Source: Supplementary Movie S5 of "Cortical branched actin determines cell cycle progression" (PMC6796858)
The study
The authors use MCF10A cells, an immortalised but untransformed human breast epithelial line, to ask how actin networks at the cell edge relate to migration, to growth factors and substrate rigidity, and to cell cycle progression.

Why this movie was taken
It accompanies experiments in which cells are plated on fibronectin-coated polyacrylamide gels of different stiffness. Two panels side by side: left, soft gel (labelled 0.2 kPa); right, stiff gel (labelled 1.8 kPa). The images are greyscale transmitted light, apparently phase contrast, with no fluorescent marker; bright halos are optical. The cells are most likely unmodified MCF10A; the available caption does not give genotype or treatment. The printed clock runs from 0 to 495 min over 100 frames, about 5 min apart. The white bar at lower right is a scale bar; its length is not given in the available text.

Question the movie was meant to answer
How do the shape, edge activity and behaviour of the cells over time compare on the soft and the stiff substrate?

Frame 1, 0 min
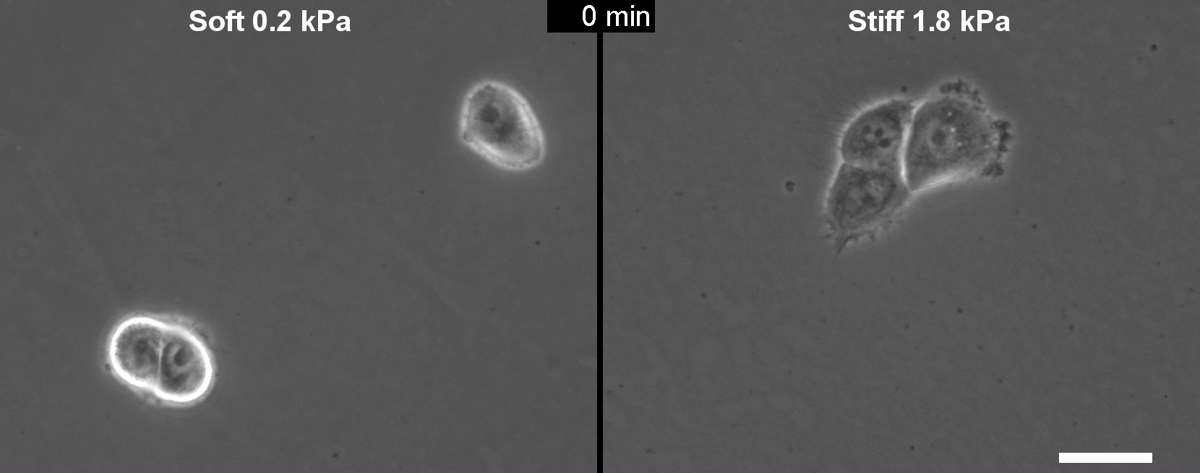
MCF10A cells hold fibronectin through integrins, which couple to the actin network inside. In such cells, Arp2/3-branched actin pushes out thin lamellipodia, while myosin II pulls on the adhesions. On a stiff substrate, resistance to that pull generally reinforces adhesions and lets the cell spread; a very soft gel yields, so adhesions tend to stay weak and cortical tension keeps the cell round. Cadherin junctions hold neighbours together. The experiment asks how a roughly ninefold difference in stiffness changes edge protrusion, shape and movement, with possible consequences for cell cycle entry, which these unlabelled images cannot report directly.

At the start the two populations already differ. On the soft gel, a single cell and a contacting pair remain compact; the pair's intense phase halo indicates tall, rounded bodies, with only a faint fringe at the base that may be thin membrane touching the gel. The pair could be recent daughters or cells that met; one frame cannot tell. On the stiff gel, three joined cells lie flatter, with nuclei and nucleoli visible. The largest has dark, folded patches at its free edge, probably ruffles, and the lower cell bears spikes that could be filopodia or retraction fibres. Whether these edges are advancing needs later frames.

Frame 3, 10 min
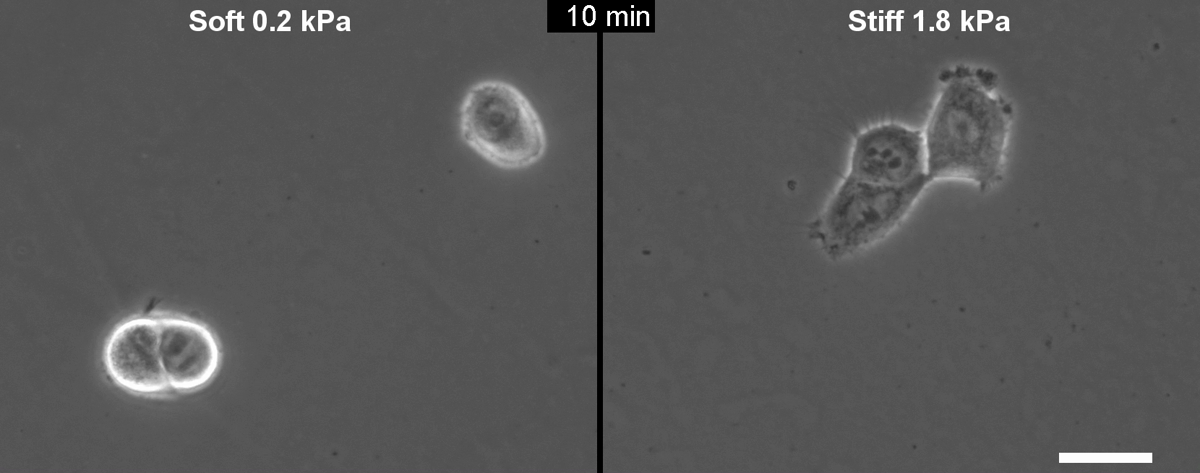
The joined cells on the stiff gel are pulling the group out into a line, because the two end cells protrude in opposite directions while their junctions hold. The largest cell drops most of the ruffles along its outer side and concentrates them at the end farthest from the lower cell, where its edge moves forward; this suggests actin assembly is becoming polarised. The lower cell lengthens the opposite way, with small ruffles at its tip. The middle cell's contact with the largest cell shortens, and its free margin bears fine spikes, most likely retraction fibres. The largest cell's inward-curved trailing edge fits contractile tension between anchored points.

On the soft gel, the pair turns by roughly a quarter to a third of a right angle without leaving its place, and its shared junction bends. The cells are therefore active, but their forces yield rotation rather than spreading or travel, perhaps because adhesion is weak. A dark tuft now at the pair's edge may be a brief ruffle or debris. The single cell barely changes.

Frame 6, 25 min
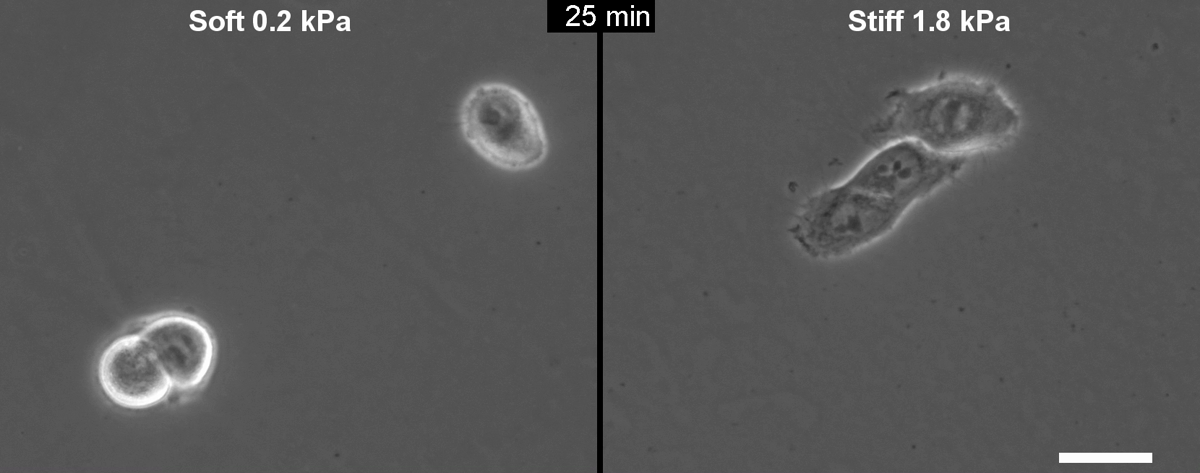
The largest cell on the stiff gel abandons its front and builds another, so its polarity is not yet stable. The outward ruffles first shift and split between opposite corners; by 25 min the far end has largely lost them, and a new ruffled extension points back along the free side of the middle cell. The cell body turns and lengthens along this new axis, revising my earlier reading of steady outward pulling. Rac–Arp2/3 activity has probably moved to the new front, with adhesions holding there. The middle cell changes from polygonal to elongated, the lower cell keeps a ruffled leading tip, and one of these two extends a thin process beneath the largest cell. All three stay in contact.

On the soft gel, the pair turns further the same way, and its cleft deepens as each cell rounds, as expected if cortical tension outweighs junctional adhesion. The tuft is gone by 15 min, but faint fringes border both clefts, so weak basal protrusion is possible. The single cell stays put.

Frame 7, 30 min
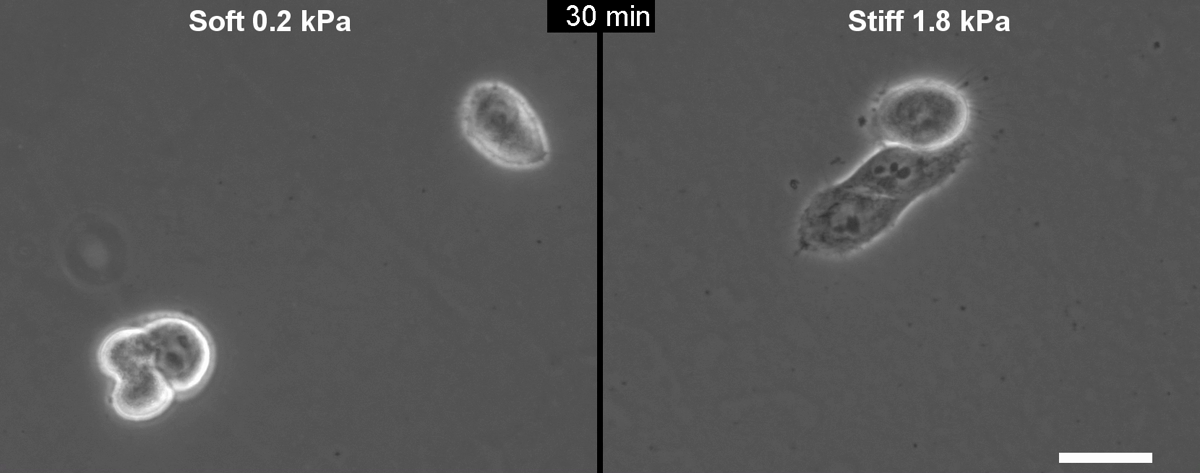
The largest cell on the stiff gel loses its spread shape within five minutes: it draws in to a compact, strongly haloed oval, and its newly chosen front collapses. Radiating retraction fibres mark where its outer edge had been, so some attachments outlast the body's withdrawal, while contact with the middle cell persists. Actomyosin contraction probably drives this. Its nuclear detail is no longer distinct, so mitotic rounding is possible, but a sudden release of the rear would look similar; division or respreading should decide. The middle cell's process advances slightly into the vacated space with ruffles at its tip, whereas the lower cell's tip pulls back a little.

On the soft gel, one member of the pair, round at 25 min, now carries an outer indentation between two lobes. This could be a cleavage furrow, making its earlier rounding mitotic rather than purely a soft-gel effect, or contractile distortion. The single cell tapers at one end but stays in place.

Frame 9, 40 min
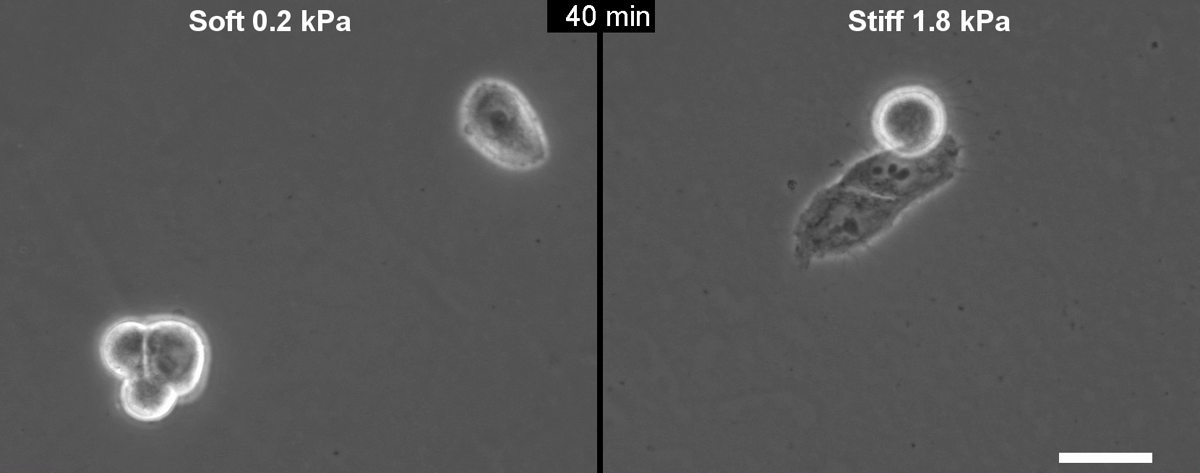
The largest cell on the stiff gel is probably entering mitosis: its oval body becomes almost spherical with a thick phase halo, and its interior shows no distinct nucleus or nucleoli. In mitotic cells generally, a stiffening actomyosin cortex and rising internal pressure drive rounding while most adhesions are dismantled. Fine retraction fibres still reach the gel, and it remains against the middle cell. A furrow would settle this. The middle and lower cells lose much of their bright side margins, suggesting flattening; ruffling persists at the middle cell's tip, while the lower cell's tip extends and then thins without net travel.

On the soft gel, the indented cell now appears as two rounded lobes, the lower one pinching in by 35 min, and a straight boundary separates the other lobe from the neighbour. Cytokinesis, an actomyosin ring cleaving the cell, is now the best explanation, although an overlapping third cell remains possible. If so, this softness permits completion of a division already under way, but says nothing about cycle entry. The single cell hardly changes.

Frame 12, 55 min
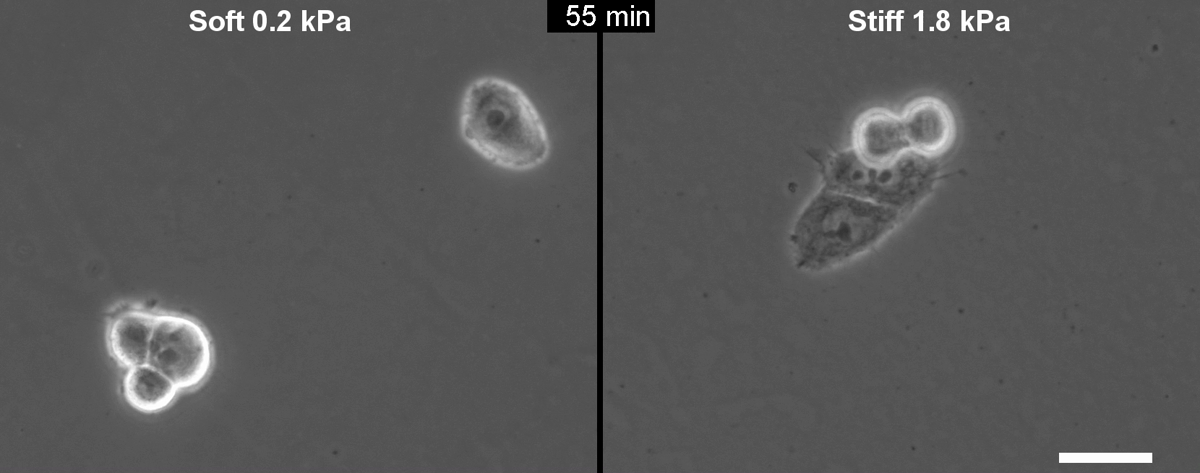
The largest cell on the stiff gel is dividing, confirming that its rounding was mitotic. It stays spherical through 50 min, then by 55 min is a dumbbell with a deep furrow, about 25 min after it first drew in. In animal cells generally, anaphase spindle signals activate RhoA at the equator, where actomyosin tightens into a ring; faint dark bands within the lobes may be separated chromosomes. The middle cell meanwhile redirects its edge: its ruffled tip withdraws, leaving thin spikes, probably retraction fibres, while a pointed ruffled extension appears on the opposite side. Its junction with the lower cell holds.

On the soft gel, three bodies now meet at distinct boundaries, strengthening the case for completed cleavage. The presumed upper daughter develops a small ruffled fringe on its free side from 45 to 55 min, while its sister remains round. This softness therefore permits protrusion, but so far little spreading. The single cell stays put.

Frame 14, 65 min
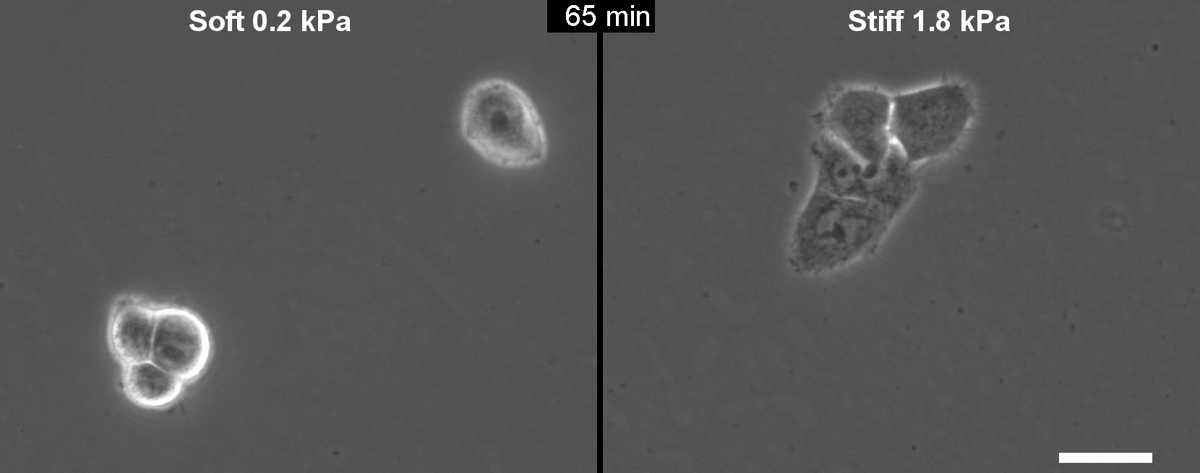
The stiff-gel division passes straight into respreading. Cleavage separates the daughters into two rounded bodies by 60 min, with small ruffles and spikes already at the free side of the outer daughter. By 65 min both have lost their thick halos and flattened into angular cells sharing a straight boundary. In mitotic exit generally, falling Cdk1 activity lets cortical tension relax and integrin adhesions rebuild, while Rac–Arp2/3 actin drives edges outward, often along retraction fibres. The inner daughter wedges into or over the middle cell, whose pointed side extension withdraws, leaving brief spikes.

On the soft gel, the presumed daughters remain tall about 25 min after apparent cleavage. The lower one broadens slightly against its neighbours, and its sister's edge tuft grows at 60 min then shrinks, so protrusion occurs without lasting spread. Weak adhesive resistance probably explains this, but one division per gel is thin evidence. The single cell stays put.

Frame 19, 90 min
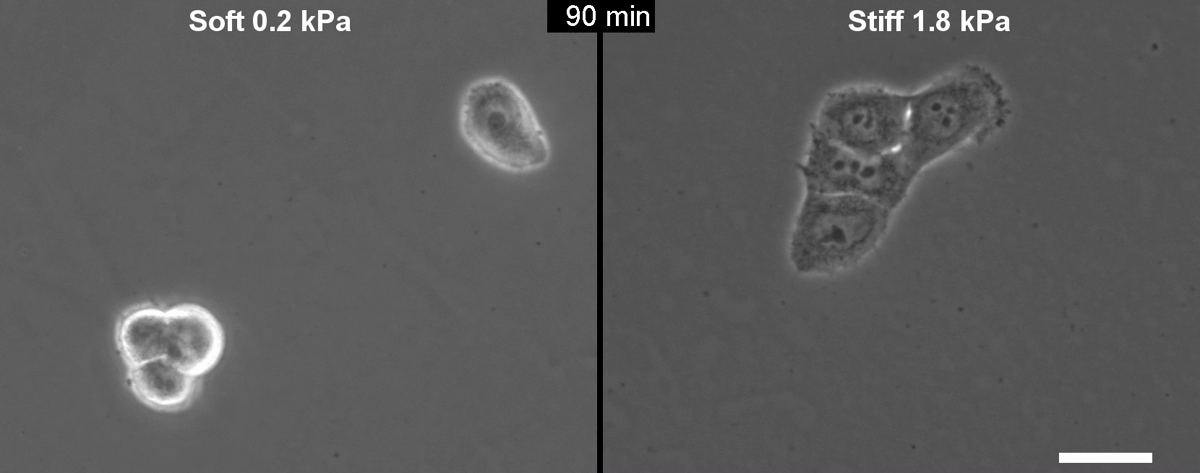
The stiff-gel daughters are completing mitotic exit, and the outer one has already rebuilt a migratory front. From 70 min it pushes a narrow ruffled protrusion from its free corner, away from its sister; this lengthens by 75 min and broadens into a lamellipodium-like edge by 90 min, probably through renewed Rac-Arp2/3 activity where no neighbour restrains it. Nucleoli become distinct in both daughters, as expected when rRNA transcription resumes in re-formed nuclei. The inner daughter's wedge against the middle cell relaxes into a broader, straighter boundary, while the bright seam between sisters shortens, perhaps as their contact closes.

On the soft gel, the upper daughter's tuft briefly becomes a dark ruffle at 70 min and is gone by 75 min. Thin skirts persist around both daughters, but their bodies stay tall. Their neighbour's boundary with the upper daughter blurs from 80 min, possibly because the two overlap. The trio shifts only slightly. The single cell, previously nearly static, draws out its tapered end. Its halo also weakens, but the whole soft field brightens from 85 min, so flattening is not established.

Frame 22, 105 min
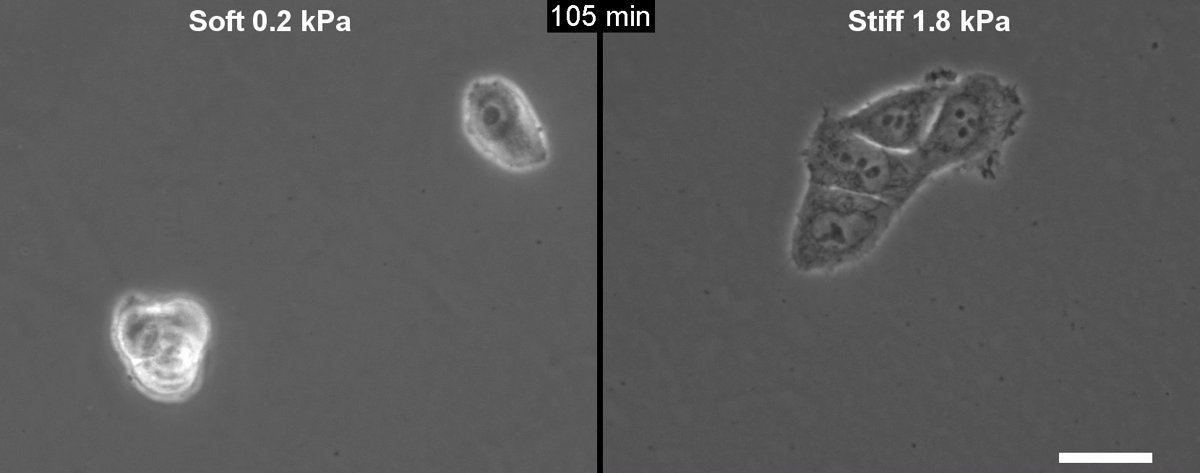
The soft-gel trio begins to lose its side-by-side arrangement. From 90 to 100 min the three bodies keep their clefts, but by 105 min the neighbour's outline dims and draws inward, the group's bright-rimmed area falls by about 8%, and curved, overlapping contours cover the lower daughter, so some cell body now probably lies above the focal plane. The neighbour may be sliding over the others, as it would if cell-cell attachment held better than its grip on the gel. The lower daughter rounding up, a cell coming loose, or an unattached cell drifting over would look much the same. The upper daughter rebuilds a ruffled fringe from 95 min, so edge actin remains active without expanding the group. The single cell stays put, though its nucleus becomes clearer, which would fit slight flattening.

On the stiff gel, the outer daughter widens its lamellipodium through 100 min, then ruffles concentrate at separate parts of the edge. The inner daughter narrows into a wedge, with fresh ruffling where its tip meets its sister, while the middle cell occupies the corner it leaves. The sisters' bright seam re-forms as a long line, so its earlier shortening was not lasting closure.

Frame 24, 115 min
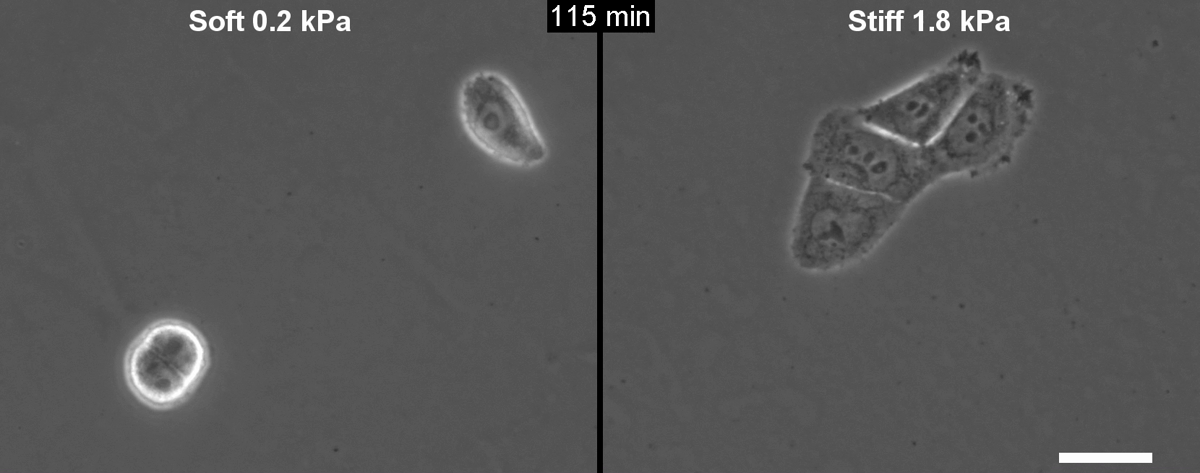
The soft-gel group goes from three bodies to two within five minutes, and the missing cell has probably come off the gel. At 110 min the contours resolve into a small round body, ringed as if out of focus, beside a two-lobed mass, while the upper daughter's fringe extends to a point. By 115 min the group's bright-rimmed area has dropped by a further quarter, the fringe is gone, and a smooth oval remains, shifted away from that side, with two similar halves across a straight seam. Which two cells these are cannot be told, and tight stacking of the third remains possible. Weak adhesion would make such a loss easy. Contraction need not be the cause, because the soft field also moves slightly and returns to its earlier brightness at this moment, so a disturbance may have contributed. The single cell narrows into a teardrop with a dark tip, suggesting mild polarisation without travel.

On the stiff gel, the inner daughter drives its ruffled tip outward along its sister, reaching open gel and becoming triangular. The outer daughter first gathers its ruffles along the free edge, then toward one corner. Both daughters therefore sustain protrusion on anchored bodies, while bright seams persist between joined cells.

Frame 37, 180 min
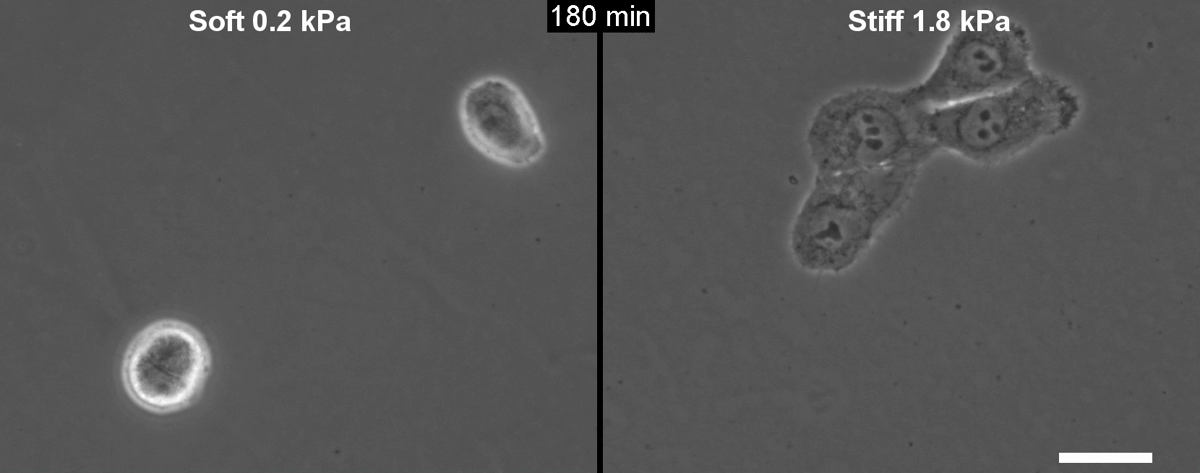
The stiff-gel daughters turn protrusion into net travel, drawing the group out against the nearly stationary lower cell. The outer daughter keeps its ruffles at one tip and elongates behind them, so its polarity is now sustained. The inner daughter moves away from the middle cell, their broad contact shrinking to a narrow neck, while the sisters' seam persists and swings round. The middle cell spreads into the vacated corner with a thin, finely spiked margin. Its seam with the lower cell dims and breaks up by 180 min, perhaps as the junction flattens or the edges overlap.

Small bright vesicles behind the outer daughter's ruffles may be macropinosomes. A larger phase-bright vacuole in the middle cell swells by 135 min, shrinks, and collapses by 170 min; its origin is unclear.

On the soft gel, the compact mass stays in place with its cleft visible. The single cell retracts its tip, rounds, then regrows a blunt one, so its earlier polarisation was transient, probably because weak adhesions could not stabilise it.

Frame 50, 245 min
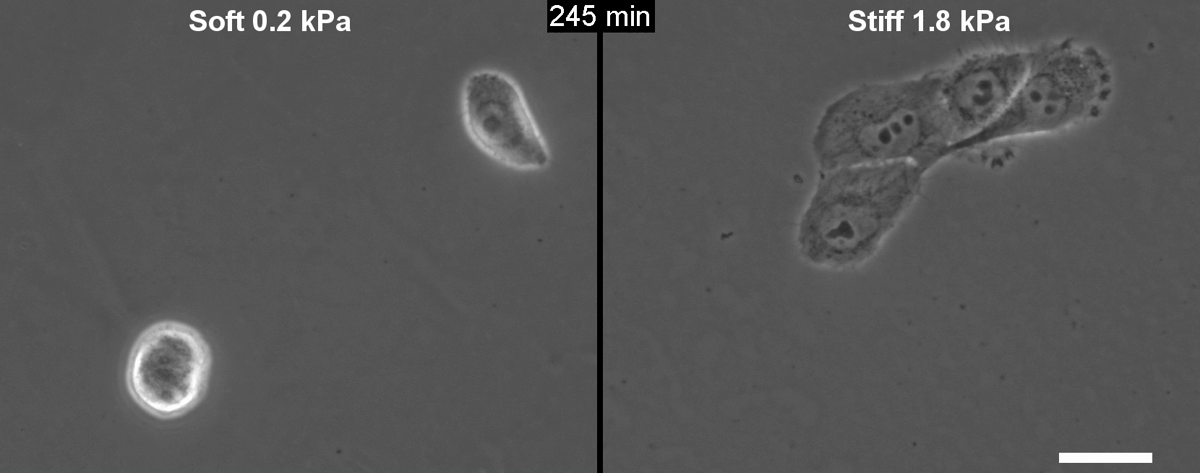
The stiff-gel daughters advance by changing neighbours without losing contact. The outer daughter keeps its ruffled front and moves into open gel, its rear drawn into a narrow tail by 235 to 245 min. Such polarity generally needs actin assembly and new adhesion in front, with myosin-driven retraction behind. Its sister slides back toward the middle cell, so their narrow neck broadens again and the daughters shift from side by side to nearly in file; their seam swings round and curves. The middle cell elongates toward them. Its seam with the lower cell sharpens from 190 min, so its earlier break-up was temporary rather than a lost junction.

On the soft gel, the single cell cycles between shapes: it rounds by 190 min, regrows a blunt tip, becomes almost circular at 225 min, then within ten minutes extends into a teardrop with a clearer nucleus, indicating flattening. The tip returns on the same side, perhaps at a surviving adhesion, but the body gains little ground. The compact mass stays round and in place.

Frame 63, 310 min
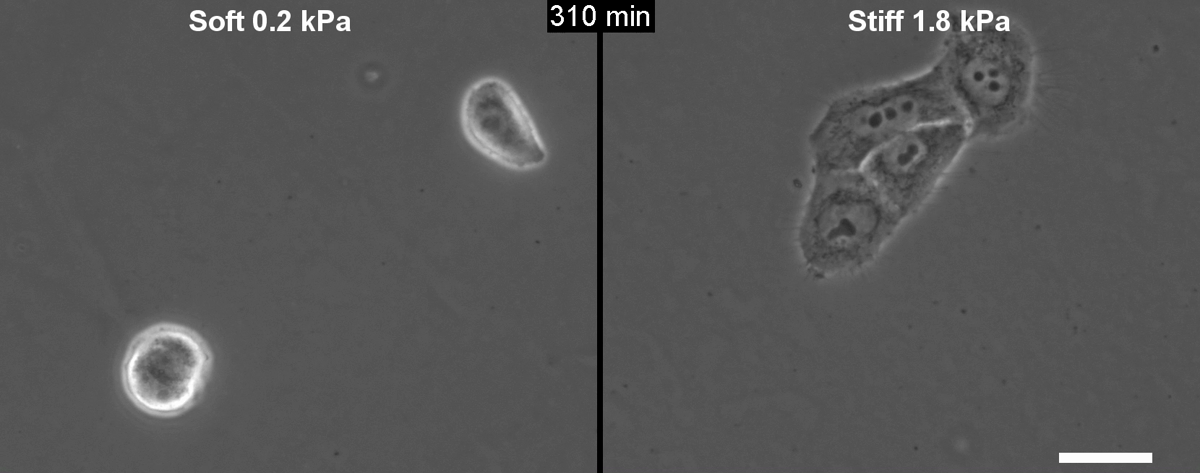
The stiff-gel cells exchange neighbours as the inner daughter drives a new front across the cluster. The ruffles beyond the outer daughter's tail probably belong to the inner daughter, reaching beneath that tail; by 265 min the tail has withdrawn and they have merged into a broad lamella. The inner daughter then follows this lamella, its nucleus moving with it, and wedges between the middle and lower cells, shortening their seam. The sisters' contact shrinks to a corner by 310 min while the outer daughter gains contact with the middle cell. Junctions are therefore remodelled while the group stays joined.

The outer daughter's front was less durable than I inferred: it turns, and by 300 min its old leading side has withdrawn to a smooth edge trailing retraction fibres. Actin protrusion has probably given way to myosin contraction there, and adhesions release last.

On the soft gel, the single cell now holds its teardrop shape for about an hour, yet polarity still gives no travel. The compact mass stays round.

